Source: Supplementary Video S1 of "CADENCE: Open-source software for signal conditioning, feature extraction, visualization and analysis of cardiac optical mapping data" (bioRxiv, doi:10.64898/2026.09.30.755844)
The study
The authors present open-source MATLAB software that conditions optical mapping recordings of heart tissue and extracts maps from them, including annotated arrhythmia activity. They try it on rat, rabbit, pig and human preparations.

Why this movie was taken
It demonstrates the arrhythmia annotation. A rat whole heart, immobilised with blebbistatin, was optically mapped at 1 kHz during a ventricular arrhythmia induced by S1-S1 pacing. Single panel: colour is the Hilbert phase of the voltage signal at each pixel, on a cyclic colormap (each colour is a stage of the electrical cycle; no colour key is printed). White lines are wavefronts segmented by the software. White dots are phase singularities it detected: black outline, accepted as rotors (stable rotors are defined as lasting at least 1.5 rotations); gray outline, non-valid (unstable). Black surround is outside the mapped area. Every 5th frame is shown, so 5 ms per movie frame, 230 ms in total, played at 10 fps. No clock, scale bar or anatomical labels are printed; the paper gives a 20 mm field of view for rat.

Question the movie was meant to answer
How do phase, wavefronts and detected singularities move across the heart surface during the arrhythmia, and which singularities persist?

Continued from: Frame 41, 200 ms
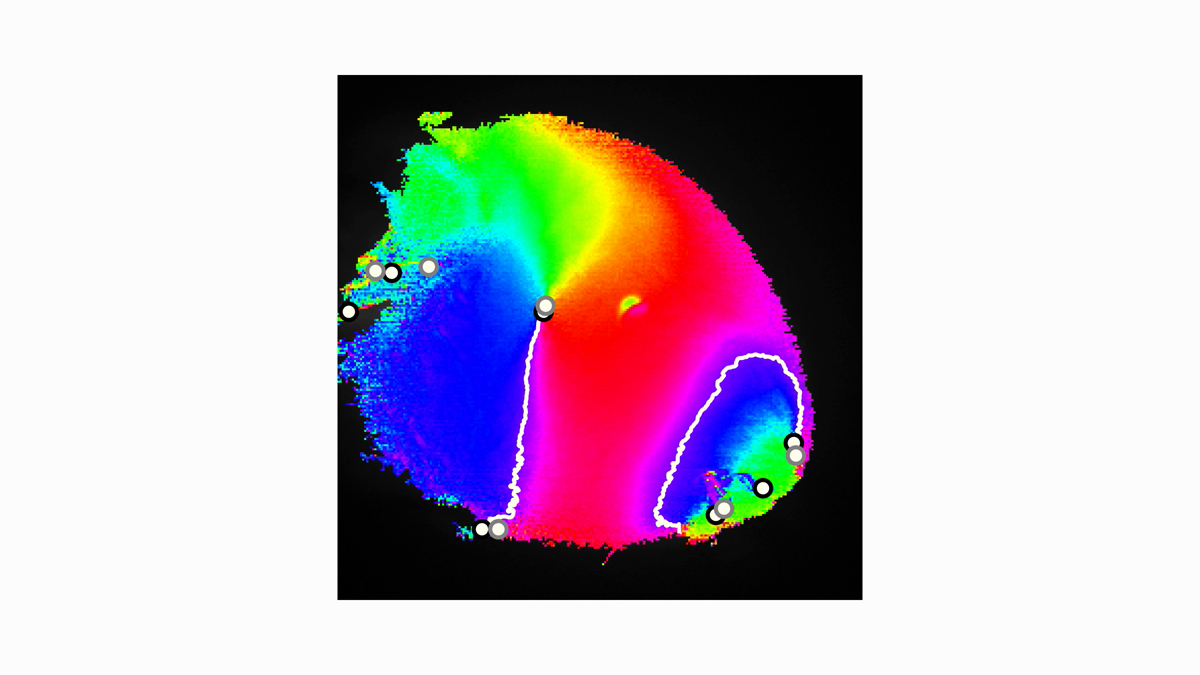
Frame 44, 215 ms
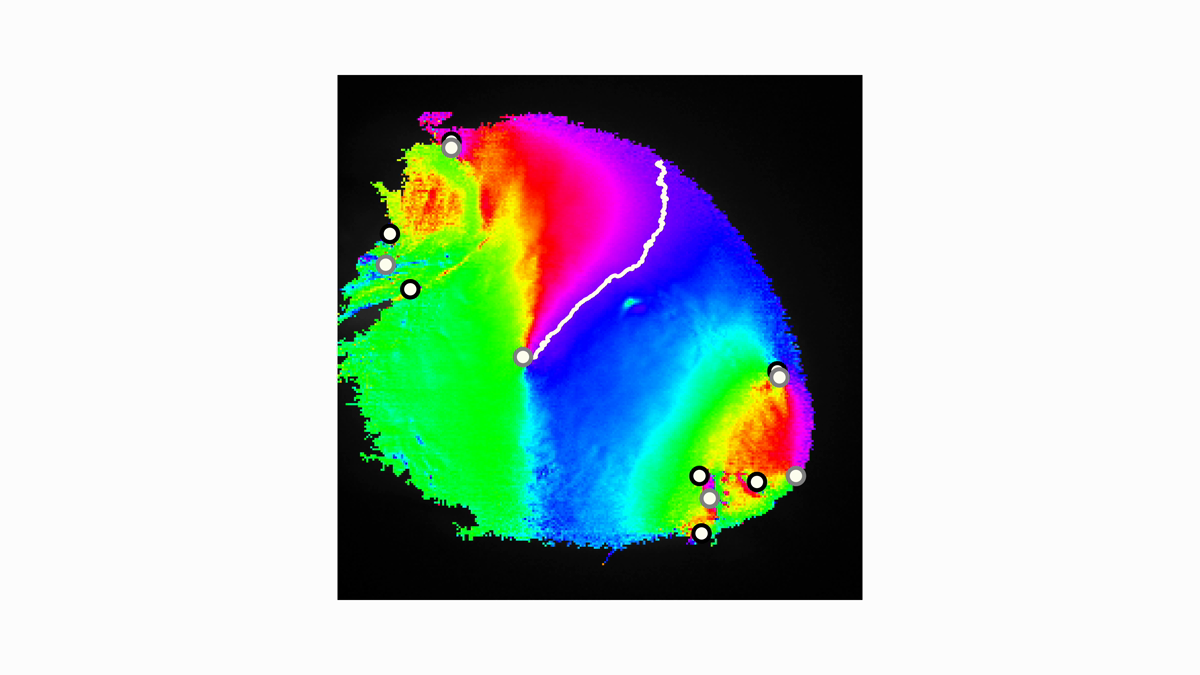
The two converging waves collide, and the surviving re-entrant front begins a sixth sweep around the inner pivot. Until 205 ms the ragged-side arm creeps at roughly 0.1 m/s while the lobe's wave covers about 0.25 m/s. The roughly 3 to 4 mm of late-cycle muscle between them then fires by 210 ms, the last cells lying close to the slower arm. With refractory muscle behind each wave, neither can continue there. The fused front turns counterclockwise into late-cycle mid-surface, and its outer end gains about 4 to 5 mm along the outer margin between 210 and 215 ms. That is near 0.9 m/s, so near-simultaneous firing of late-cycle muscle probably contributes again.

The inner pivot is non-valid again and drifts about 2 mm back toward the lower margin, so it had not settled as I suggested. An accepted outer singularity persists while sliding nearly 3 mm up the edge. Phase around it fits clockwise rotation, strengthening the figure-of-eight again, although unmapped muscle remains possible. The lobe's outer rim approaches activation, probably preparing another return. Singularities around the upper patch remain doubtful.

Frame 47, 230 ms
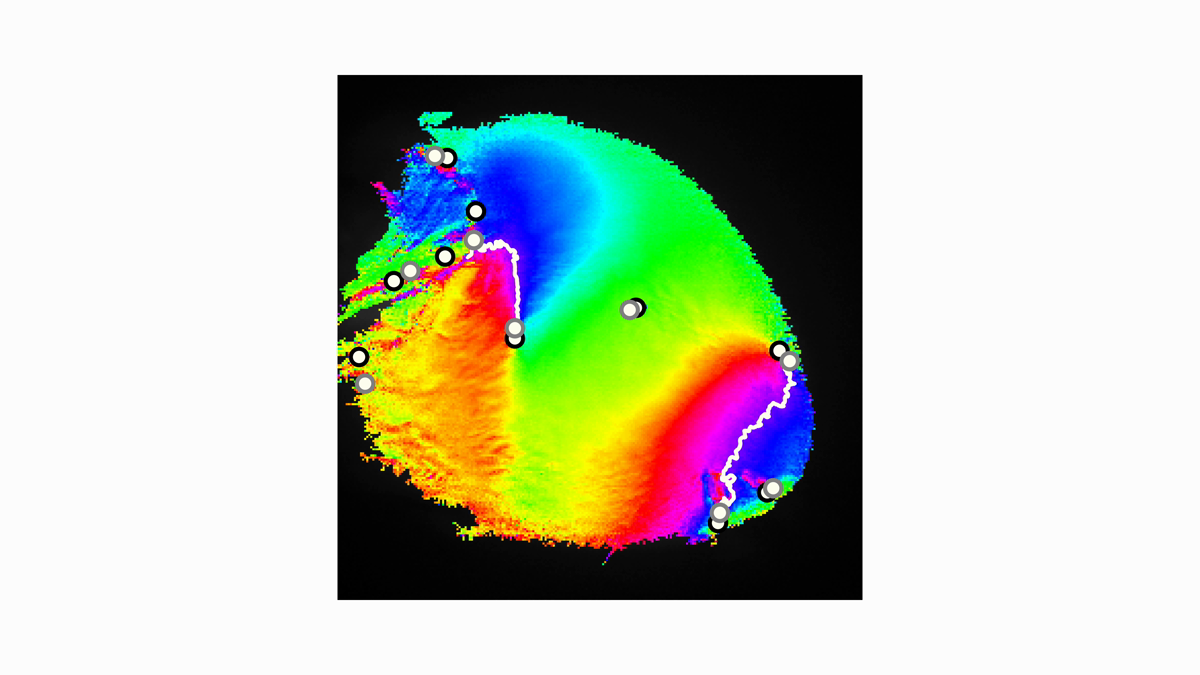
The re-entrant wave carries its sixth sweep across the mid-surface, and the next pass is already being prepared. The front turns counterclockwise around the inner pivot but slows from about 0.45 to 0.25 m/s, probably as it meets less recovered muscle. The upper patch fires almost with its neighbours by 230 ms. The ragged side has become late-cycle, so the front's path is probably open.

The lobe fires again from its outer edge at 225 ms, about 40 ms after the last such entry. Its front then swings clockwise below the accepted outer singularity. This fits a figure-of-eight with pivots about 10 mm apart, though unmapped muscle could still drive that arm.

The inner pivot holds for 10 ms, drifts about 1 mm, then briefly overlaps an accepted singularity again. An accepted singularity also appears in a tiny lagging mid-surface spot with no wave turning around it, probably a local signal defect. The movie ends with re-entry sustained, and the inner pivot outlasting most accepted labels.

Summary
Gap-junction-coupled myocytes fire one another, then stay refractory until they repolarise. Re-entry persists when a wave's broken end pivots into muscle that has already recovered. Here, the pair around a short front vanishes by 15 ms, while the long front, already ending at a singularity, loses its lower end along a probable line of block (10 ms) and turns back by 30 ms. It re-excites the lobe by 35 ms and then about every 40 ms, near 25 turns per second. The wave sweeps counterclockwise up the outer margin (55 ms), survives being squeezed to a roughly 1 mm gap (90 ms), and later leaves the lobe through wider paths (115 and 165 ms). The inner pivot ends about 8 mm from its 55 ms place, having moved from the lower margin to the mid-surface by 230 ms. An outer, probably clockwise partner comes and goes. The ragged side mostly fails to conduct early: over the first 145 ms, phase at its typical mapped site advances only about a quarter-cycle net, against about 3.7 cycles in the lobe and mid-surface. It then activates widely at 155 and 200 ms. Two waves collide at 210 ms, yet re-entry continues.

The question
Partly answered. The movie clearly shows phase rotating and fronts repeatedly turning counterclockwise around a drifting inner pivot (30–40, 55, 80, 105, 140, 165 and 215–230 ms). That pivot is the most persistent visible organising centre, although it splits along the block line near 60–80 ms and is mostly labelled non-valid. Accepted marks lie on or beside it only at 45, 60–85, 200 and 230 ms. The outer singularity is often accepted and fits a clockwise partner (115, 165, 230 ms), but disappears at 185 ms and hugs the edge. Where phase winding is clear and the mark appears isolated, nearly all accepted marks (13 of 14) are clockwise, while the non-valid inner pivot is counterclockwise. The outline may therefore reflect handedness or tracking breaks as well as stability. Singularities on the ragged side and around the upper patch are mostly brief or follow patchy phase; lines of conduction block are known to produce jumping or false singularities (PMC8494009). Surface phase without trajectory identities cannot settle which are true rotors or exclude deeper sources.

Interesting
1. The heart returns near its opening arrangement: at 0 and 230 ms the mid-surface pivot differs by under 0.5 mm, with similar fronts on both sides. At 0 ms a second counterclockwise point sat at the lower margin; when the mid-surface pair vanished, re-entry continued around that one. Structure may guide a slow repeating drift, and another such handover could follow. Confidence is low, from one recurrence. Longer recordings and fibre or scar mapping could test it.

2. Outer-margin myocytes repeatedly fire almost together; one front jump implies over 2 m/s (135 ms). Intramural or Purkinje excitation is possible, though gradual phase could make the segmented line jump. I am confident of the pattern, not its cause. Raw activation times, transmural electrodes and endocardial ablation would help.

3. The ragged side changes from stalled conduction (45, 95, 135 ms), where phase in some muscle even runs backward, to broad activation (155, 200 ms) as the pivot drifts. Changed arrival timing or direction may allow sodium channels more recovery. Backward phase suggests small responses without full firing, or weak signal. Confidence is moderate, limited by noisy signal. Local action potentials and premature stimuli at controlled intervals and directions could test this.

